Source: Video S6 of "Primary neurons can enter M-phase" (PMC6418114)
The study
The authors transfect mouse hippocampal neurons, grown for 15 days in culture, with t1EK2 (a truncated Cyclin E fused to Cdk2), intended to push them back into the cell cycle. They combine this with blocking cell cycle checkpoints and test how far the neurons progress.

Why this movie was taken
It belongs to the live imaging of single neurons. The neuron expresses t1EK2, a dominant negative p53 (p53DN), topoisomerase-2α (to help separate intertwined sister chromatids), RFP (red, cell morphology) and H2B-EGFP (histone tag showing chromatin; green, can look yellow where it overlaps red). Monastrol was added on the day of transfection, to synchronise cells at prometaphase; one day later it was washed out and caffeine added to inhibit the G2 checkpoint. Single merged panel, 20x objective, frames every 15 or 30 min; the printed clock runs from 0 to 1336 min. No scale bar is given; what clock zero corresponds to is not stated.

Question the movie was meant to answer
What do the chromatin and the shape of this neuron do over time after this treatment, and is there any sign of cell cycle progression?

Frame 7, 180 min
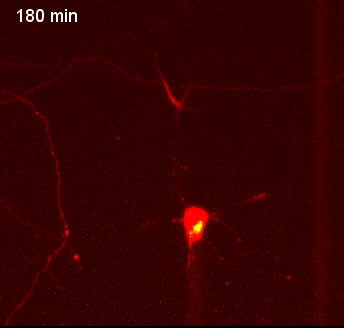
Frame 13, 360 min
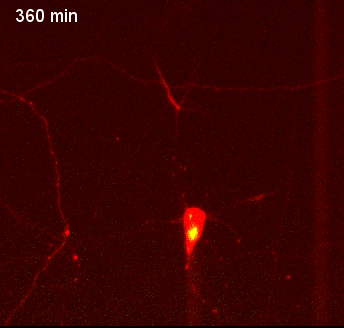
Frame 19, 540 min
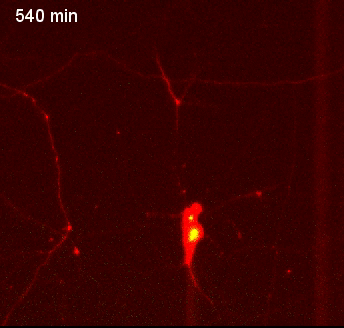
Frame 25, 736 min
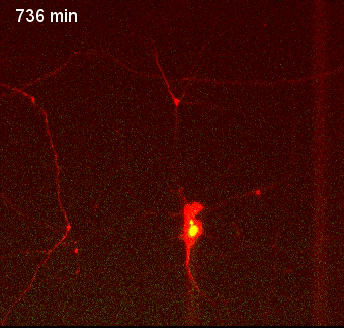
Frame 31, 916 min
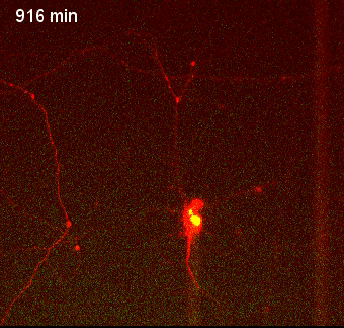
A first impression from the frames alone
Apical dendrite empties as chromatin compacts, then refills along the same path about 15 h later. Seen: the RFP-filled shaft thins between 60 and 90 min, as H2B-EGFP packs into a small bright mass, and is almost empty by 150 min. A very thin link is traceable from about 826 min. The shaft gains RFP at 976-1006 min, is filled at 1036 min and stays filled, with the fork in the same place and no general fragmentation. Established: mitotic Cdk activity remodels microtubules and adhesion, and many dividing cells keep thin retraction fibres that guide respreading. Inference: this neuron may treat its dendrite like a retraction fibre, emptying it at mitotic entry and refilling it on exit without division, so dendrite geometry could survive a failed M phase. Reversible stress-induced collapse is the main alternative. The 1036 min step coincides with a field shift and probably refocusing, so only the direction of refilling is secure, not its speed.

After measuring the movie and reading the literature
Main dendrite empties, then refills in place
In one cultured neuron pushed towards cell division, the main dendrite lost nearly all its fluorescent filling as the chromatin compacted, stayed nearly empty for about twelve hours, then refilled along the same line, while its side branch did not return.

Two limits come first. This is one neuron, and no movie shows a t1EK2-negative neuron under monastrol and caffeine, nor Cdk1 perturbation, a membrane marker or z-stacks. The cause is untested.

What is seen is solid. Normalised to an unrelated process in the field, apical shaft RFP fell from 2.36 to 0.50 between 60 and 90 min, stayed at 0.25-0.44 from 120 to 826 min, reached 0.65 by 1006 and 1.49 by 1336 min. The bystander did not dim at the collapse. In the same step H2B-EGFP compacted from 112 to 62 px, although some loss had begun before.

Refilling overlaps a stage jump and display change at 1036 min, but the shaft had already gained nearly threefold from 676 to 1006 min while bystander signal was almost flat. The late shaft follows the early path within 2 px on 9 of 10 rows. Recovery is selective: 1 of 5 measured paths recovered; the side branch and lower-right dendrite did not, and the right process brightened only near the soma.

Other movies are mixed. Process signal is lost around condensation in 3 of 3 that show its onset (S3 right, S5, S9), and one interphase neuron shows no loss. But S5 lost about 40% before condensing, and died. Refilling recurs in 1 of 3: S9, partially, after a completed division. No second case follows a failed division. S7 and S8 are uninformative.

The best reading is M-phase-linked thinning followed by reopening of a surviving track, about 55%. Stress recovery remains a serious rival: S5 supports it, and nearby axons bead at about 976-1036 min. Severing and regrowth cannot be excluded, since mid-shaft is unresolved for hours. 'Refilling on exit' is not shown: H2B stays compact and near saturation.

The source paper already reports emptying with condensation and recovery of the axon initial segment after failed division. Figs 4, 5, 6 and S2 show no dendrite refilling; Figs 1-3 and S1 were not viewed. The nearest opened work is PMC5290330: radial fibres thin nearly to invisibility in mitosis yet persist. What remains new is narrow: same-path, branch-selective refilling of a mature neuron's main dendrite after an unfinished division, in one cell.

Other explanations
1. Reversible drug or culture stress (about 30%; not excluded). For: S5 retracts before condensing and dies; neighbouring axons bead from about 976-1036 min; detached blobs and lost branches. Against: bystander intact at the collapse; S3 and S9 show loss with condensation under other drug protocols. 
2. Severing with regrowth along the old track or fusion with the fork remnant (about 15%; can coexist with either). For: mid-shaft unresolved for about 9 h. Against: fork remnant keeps RFP, path identical, thin line precedes thickening. 
3. Focus or display artefact: excluded for the emptying and for the direction of refilling; likely contributes to the 1036 min step. 
4. Another cell's process: very unlikely, the shaft joins the same soma and fork.

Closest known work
Nearest opened: PMC5290330: human radial glia keep the basal fibre in M phase while it thins until 'nearly undetectable except for intermittent varicosities'; neuroepithelial cells retract it and regrow after cytokinesis. Same thinning and recovery; differs in being progenitors, and successful, fast divisions. 
PMC6418114 (opened, source): same emptying with condensation, and axon initial segment recovery after failed division; no dendrite refilling found. 
PMC7619237 (opened): isomorphic divisions keep interphase shape; no emptying, not mature neurons. 
PMC3510051 (abstract only): Drosophila R8 neurons enter mitosis without cytokinesis. 
PMC12502544 (abstract only): dendritic beading after seizure-like activity, for the stress rival. 
Left as new: same-path refilling of a mature neuron's main dendrite after an unfinished division, with other branches lost, in one cell.

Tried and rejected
Focus as the whole cause: rejected by bystander and pre-1036 rise. Whole-arbor preservation: rejected. Loss always following condensation: rejected, S5 loses much signal first. Refill wave from the fork: stub lengthens slightly in frames 16-24, too weak to claim. Refilling timed to chromatin decondensation: not testable, green near saturation. S7 as refilling: no clear change. S8: too dim, display changes.

